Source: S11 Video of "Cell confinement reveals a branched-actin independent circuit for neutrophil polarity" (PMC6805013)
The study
The authors use human neutrophil-like cells (differentiated HL-60), knock out parts of the machinery that builds branched actin, change the cells' mechanical surroundings, and test how cell polarity and movement are organised.

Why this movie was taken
It illustrates the tracking of the cell boundary used to compare edge movement with Rac activity. The cell is WAVE-null (HEM1 knockout, lacking the WAVE complex, an activator of Arp2/3 branched actin assembly). It sits on fibronectin-coated glass, squeezed under a PDMS device (chamber height stated as below 5 µm), in medium with 10 µM caged fMLP, a chemoattractant released by UV; the caption does not say when it was released. Left: PakPBD-mCitrine fluorescence (grey), a biosensor for active Rac, with the computed boundary as a coloured line. Right: boundaries alone, with earlier outlines apparently kept as overlays. Colours appear to mark position along the boundary, not signal strength (our reading). Single confocal plane, images acquired 1 s apart; no clock. Scale bar 10 µm.

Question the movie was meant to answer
Where and when does the cell edge move, and how does this relate in space and time to the Rac biosensor signal?

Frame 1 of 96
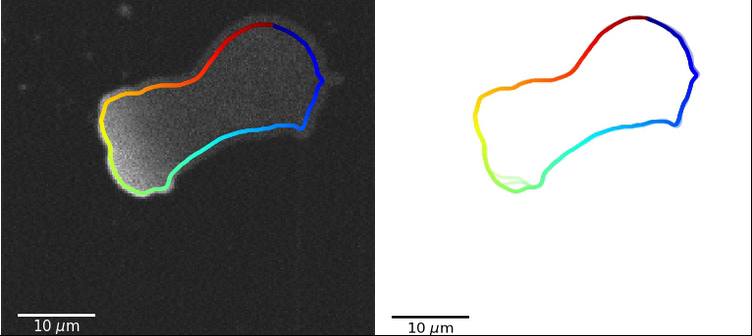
This neutrophil-like cell is already polarised, with active Rac concentrated at one end even though it lacks the WAVE complex. Normally, fMLP binds a G-protein-coupled receptor whose signalling activates Rac at the front. Rac-GTP engages WAVE, WAVE activates Arp2/3, and branched actin pushes out a broad lamellipodium, while RhoA and myosin II contract the rear. Actin and membrane tension also feed back on Rac. Losing HEM1 cuts the main link from Rac to Arp2/3, so the experiment asks whether edge movement still follows Rac activity in space and time.

PakPBD binds Rac-GTP, and its signal is strongest in the lower lobe, fading through the waist to a dim opposite lobe. The signal fills much of the bright lobe rather than forming a thin rim, and without a volume marker some of it could be unbound probe in thicker cytoplasm. The Rac-rich lobe appears to have just advanced, since faint outlines, presumably earlier ones, lie inside its tip. At the dim end they lie slightly outside the present edge, consistent with modest retraction of a rear. Protrusion is local, covering only part of the Rac-rich edge. It could come from residual actin assembly or from pressure-driven blebbing under confinement; actin is not imaged, so the frame cannot say which. Whether fMLP has been released yet is also unknown.

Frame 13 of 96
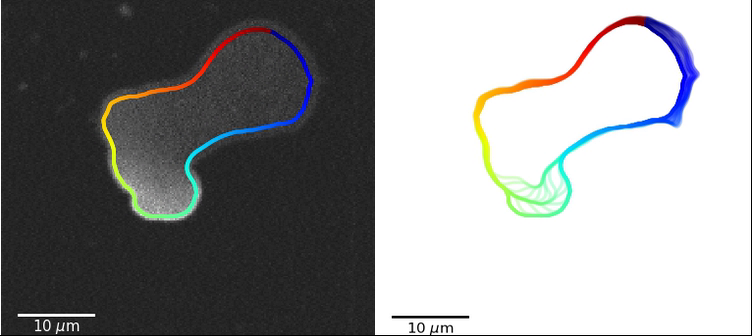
Over these 12 seconds the WAVE-null cell advances its Rac-rich pole through one protruding zone that travels along the edge. Only about 5 µm of edge is active at a time, pushing out at roughly 1 µm/s. The zone first slides toward the concave side, where the lobe's corner swells into a knob. After about 6 seconds it turns and runs back across the tip at 1.5–2 µm/s, with a notch marking its leading margin; each stretch stops once the zone has passed. Such fast, rounded growth fits a bleb that keeps peeling membrane off the cortex at its margin while new cortex forms behind. In the study's F-actin movie of another confined WAVE-null cell, the freshest edge is poor in F-actin and shifts sideways in the same way. Residual actin assembly remains possible here.

Active Rac is highest on the lobe's outer flank at the start, yet that flank barely moves, even drawing in slightly. The newly advanced tip brightens later as the flank dims. High Rac therefore does not by itself make an edge protrude, and inflowing cytoplasm could carry some probe forward.

The dim pole retracts by roughly 1.5 µm and loses its pointed corners, as expected if the rear is contracting and detaching.

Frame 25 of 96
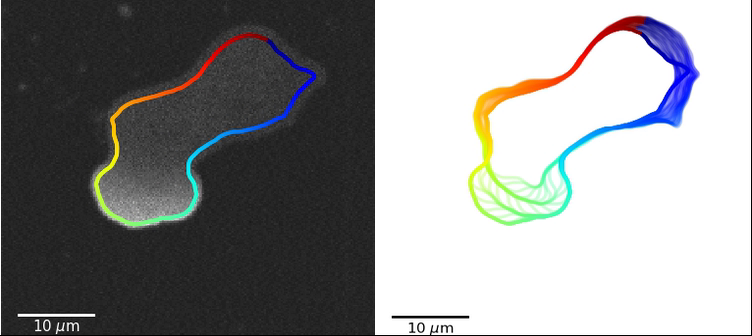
The WAVE-null cell carries its protruding zone round to the outer flank, turns it back toward the tip, and then briefly loses it. The zone fills the notch and reaches the outer flank by about 3 seconds, pushing that side out by roughly 3 µm. It reverses and sweeps back along the edge at about 2 µm/s, then the front nearly stops for 3 seconds before growth resumes at the tip. This continuous sideways travel, with growth of about 3 µm² per second until the stall, still fits a bleb whose leading margin peels while its trailing side is stabilised, though actin-driven pushing remains possible.

Active Rac becomes confined to this lobe, while the dimming shoulder above draws in by about 1 µm. The lower flank that was Rac-rich but still earlier advances only when the travelling zone reaches it, so Rac may permit protrusion without timing it. As the zone sweeps, the Rac peak shifts the same way but less far.

The rear withdraws by about 1.5 µm, except at one point that pushes outward by roughly 1.5 µm over 3 seconds, around the moment the front stalls. The dim fringe outside the outline moves out too, so this is a real small protrusion. It may be a rear bleb, with pressure that the front no longer relieves escaping there, but that is a guess from timing.

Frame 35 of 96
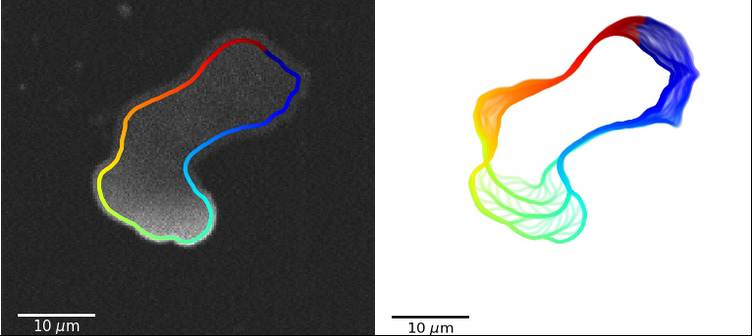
The WAVE-null cell restarts its front at the tip and sends the protruding zone to the concave side and back. A bulge breaks from the flat tip, moving nearly 2 µm in 2 seconds, and the active edge then slides round the concave corner at about 1.5 µm/s. About 6 seconds in it turns and returns toward the tip, which is why the corner bulges and the edge below it then fills forward. The moving zone never splits and adds a steady 3 µm² each second, so the local starts and stops come from one protrusion passing by. That again fits a travelling bleb, though a wave of residual actin assembly is possible.

The strongest Rac signal drifts from the outer side toward the concave side, seconds behind the moving edge. The outer flank dims without advancing. Rac activation may therefore follow protrusion, though inflowing cytoplasm could also carry probe.

Meanwhile the low-Rac shoulder draws in by about 1.5 µm, and the pointed rear protrusion withdraws 2 µm and blunts. Contraction there probably drives cytoplasm forward.

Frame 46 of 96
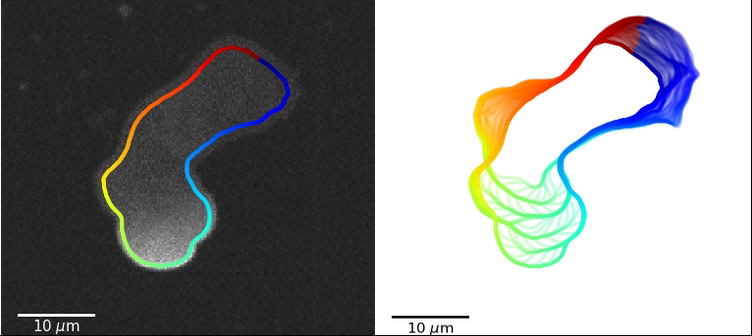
The WAVE-null cell keeps one stable front while the protruding zone makes another full pass across it. The zone fills the notch at the tip and moves on toward the outer flank, turns there after about 4 seconds, and runs back over the tip to the concave side at 1.5–2 µm/s. The notch left on that side is its leading margin, not a gap between two blebs. The front gains ground on every pass, because each sweep lays a new strip of edge over the last. This still favours a travelling bleb, without excluding actin-driven growth. Its regular reversal probably reflects a limit to where membrane can peel, perhaps firmer cortex on the flanks.

Active Rac stays highest near the tip, behind the active edge, which by now has moved on to the concave side. The concave flank dims but holds its position, so falling Rac does not force prompt retraction; the signal's shift could still partly reflect inflowing probe.

The low-Rac rear withdraws roughly 1.5 µm and rounds off while the shoulder draws inward, as the tip gains about 3 µm. Contraction at the rear and shoulder probably helps supply cytoplasm and pressure to the front, though myosin is not imaged.

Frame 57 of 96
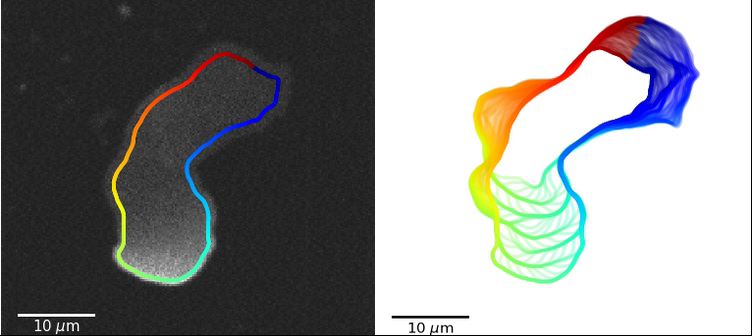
The WAVE-null cell moves nearly straight ahead by sweeping its protruding zone from one side of the front to the other. The zone fills the notch on the concave side in about 2 seconds, turns at that corner, and then runs continuously across the tip to the outer corner at about 1.5 µm/s. The concave knob, the forward tip and the outer bulge are successive positions of this one zone, since the active edge stays unbroken and adds about 3 µm² each second. As each stretch falls behind the zone it stops, suggesting that cortex or attachment is restored there while membrane peels at the leading margin.

Active Rac follows this sweep with a smaller swing and a delay. It is strongest toward the concave side as the edge crosses the tip, and its peak is still near the tip when the edge has reached the outer corner. Rac does not rise before the edge arrives, though probe carried by inflow could add to the later rise.

The low-Rac rear and shoulder each withdraw roughly 1 µm, while the concave flank and waist hold still. That fits rear contraction feeding forward flow through a stable, probably stiffer or attached, middle. The rear regains a pointed corner, perhaps a tail detaching unevenly.

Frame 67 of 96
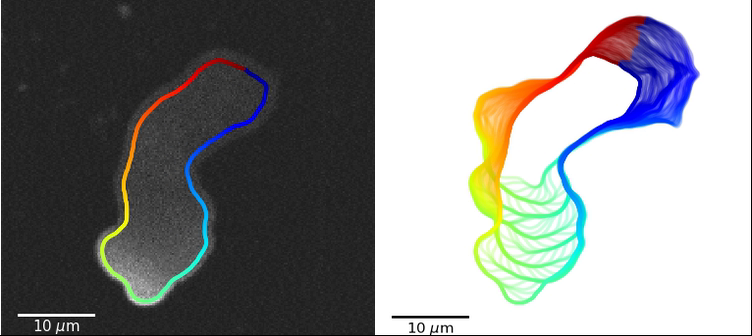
The WAVE-null cell turns its protruding zone at the outer corner and brings it back to the tip. The outer knob pushes about 2 µm sideways in 3 seconds. The active edge then reverses and slides down the bulge, widening it forward until it is level with the tip and filling the notch between them. Near the tip it turns once more, shaping a narrow knob that starts to spread outward again. The return covers less of the front than before, stopping short of the concave corner. Unbroken sideways travel again favours a bleb peeling along its margin, with residual actin assembly still possible.

Active Rac is spread across the tip while the knob pushes out. It becomes strongest toward the outer bulge only after that edge has stopped, while the moving edge is already returning to the tip. Rac concentration thus seems to lag the protrusion by several seconds, though inflowing probe could mimic that. The dimming concave-side corner draws in slightly.

The rear withdraws over 1 µm and rounds off, so its recent point was transient. The outer waist now draws in similarly while the concave side holds, so only the latter is a stable middle; contraction along the outer side may help drive flow forward.

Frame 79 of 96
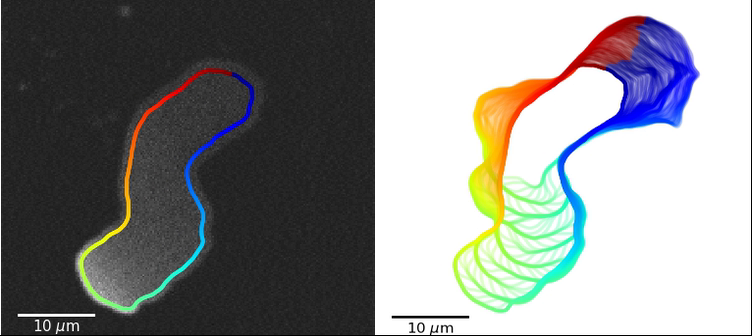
The WAVE-null cell runs its protruding zone from the tip out to the outer flank and back, so the front swings outward. The knob at the tip stops advancing at once, and the active edge slides sideways along its outer notch at about 1.5 µm/s, reaching its limit after 5 seconds. It then reverses and returns along the edge to the tip, where a small knob forms at the end. This out-and-back pass moves the outer corner nearly 3 µm and adds over 3 µm² each second, again fitting one travelling bleb, without excluding residual actin assembly.

The Rac peak shifts toward the outer lobe only as the edge is coming back, and it remains there when protrusion has returned to the tip, so Rac again trails the moving edge. Its peak also begins to weaken although the cell as a whole does not dim, so the probe is becoming less concentrated at the front. Inflowing probe could still contribute to the shift.

The concave flank of the lobe now draws in by about half a micrometre while the inner bend holds, so the stable middle is smaller than I described. The low-Rac rear retracts by nearly 2 µm, probably contracting and helping to supply the new lobe with cytoplasm.

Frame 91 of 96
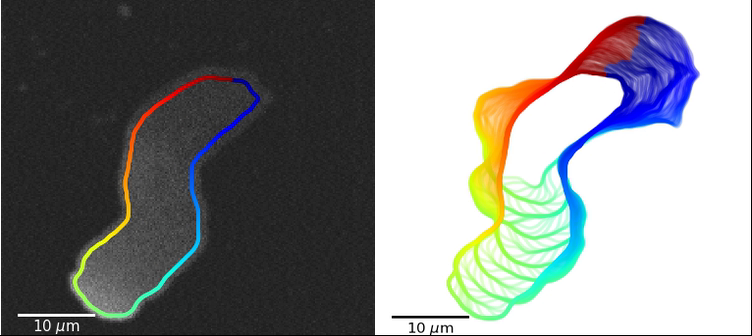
The WAVE-null cell's travelling protrusion starts another outward pass but fades and stops. The edge surges about 1 µm at the tip, then slides toward the outer flank while growth falls from 3 to about 1.5 µm² per second within 3 seconds. A brief revival pushes a small bulge about 1 µm sideways, and by about 11 seconds the front is nearly still. If this is a bleb, its margin has stopped peeling, perhaps because cortex has caught up or pressure has dropped; the movie cannot tell which.

Active Rac leaves the outer lobe for the tip, and the dimming outer corner draws in about half a micrometre. The front's Rac peak falls by a further 15% or so while the whole cell keeps its brightness, so polarity weakens as protrusion fails. Either could cause the other.

The inner bend fills outward by about half a micrometre as the flank below it draws in by 0.7 µm, straightening the concave side. The low-Rac rear retracts nearly 1 µm along its top, but its corner pushes outward by about 1.3 µm into a point while the front is slow, then slips back by half a micrometre. The dim fringe moves with it, so this is a small rear protrusion and not merely an attached tail left behind.

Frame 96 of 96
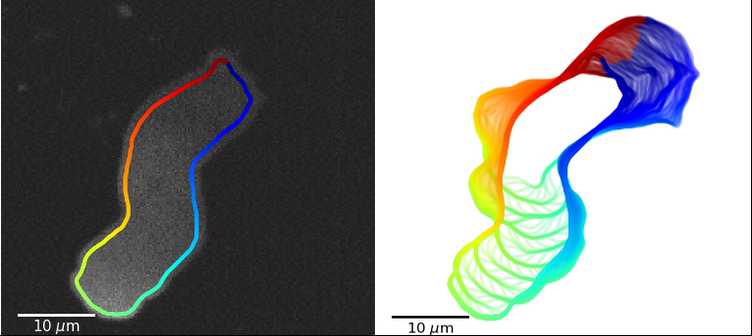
The WAVE-null cell's Rac-rich front, already nearly still, stays paused while a small protrusion bursts from its low-Rac rear. The front draws in by about 0.3 µm on one side. The Rac biosensor remains brightest there but keeps weakening, so high Rac again marks the front without ensuring protrusion, and the loss of movement and of Rac enrichment go together.

A kink appears at the rear edge, surges over 1 µm in one second, slows, and stops after roughly 2 µm. The dim fringe outside the outline bulges too, so this is not just an edge-tracking artefact. The burst-and-stop motion and lack of Rac enrichment suggest a rear bleb, where contraction drives membrane out through a weak or detached cortex. A newly exposed thin membrane remnant is also possible. The front was still before the rear gave way, so venting rearward cannot have started the pause; pressure no longer relieved at the front may instead have found the rear, but that is a guess from timing.

The neighbouring tail point slips forward about 1 µm, so any attachment there is yielding.

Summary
In neutrophils Rac normally drives the front through WAVE and Arp2/3, while myosin contracts the rear. This confined WAVE-null cell lacks that link, yet keeps one Rac-rich front and one low-Rac rear. The front advances roughly 16 µm in 95 s. It does so through a single protruding zone, about 5 µm of edge moving outward at about 1 µm/s, which travels sideways along the front at 1.5–2 µm/s and reverses every 6–10 s. Each pass lays a new strip on the front. The zone stalls briefly at 21–24 s, fades after about 80 s and stops near 89 s, as Rac enrichment at the front weakens. Meanwhile the rear withdraws and much of the flanks narrows, but the rear pushes out small protrusions during the front's pauses. A travelling bleb fits best: in the study's F-actin movie of another confined WAVE-null cell, a fresh, F-actin-poor edge also shifts sideways. Neither actin nor myosin is imaged here, and residual actin assembly could contribute.

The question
In space, active Rac marks the pole where the edge moves, about a quarter of the boundary, but not the exact moving site, which is smaller and shifts within it (frames 1, 25, 46 and 79). In time, Rac just inside the edge is lowest about 2–3 s before a stretch protrudes and about a tenth higher 3–5 s after. The Rac peak swings with the zone but less far and later (frames 57 and 79). Rac therefore follows fine-scale protrusion more than it leads it, while bright edges can stay still (frames 13 and 96). The lag is modest and comes from one cell. Without a volume marker, inflowing probe cannot be excluded and cause cannot be assigned.

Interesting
1. The protruding zone zigzags across the front without splitting (frames 1–79). In Dictyostelium, blebs form preferentially where the membrane is concave [PMC5532237], so the notch at the zone's margin may favour the next detachment, while new cortex behind prevents return. The motion is clear, the mechanism only probable. Image membrane and F-actin together, then inhibit myosin II or residual Arp2/3.

2. The rear protrudes by 1–2 µm at about 21–24, 82–86 and 92–94 s, each time the front slows or stops. Shared pressure may escape wherever the cortex fails. The coincidence is fairly sure, but which end changes first differs between episodes, so cause is open. Weaken the rear cortex locally by laser and watch the front.

3. The front gains more ground than the rear point, which withdraws about 9 µm, so the cell becomes longer and narrower (frames 1, 79 and 96). Rear adhesion may delay detachment. The elongation is fairly sure; the cause is a guess, and the rear's dim fringe adds error. Compare fibronectin with a non-adhesive coating, and image adhesions and myosin.

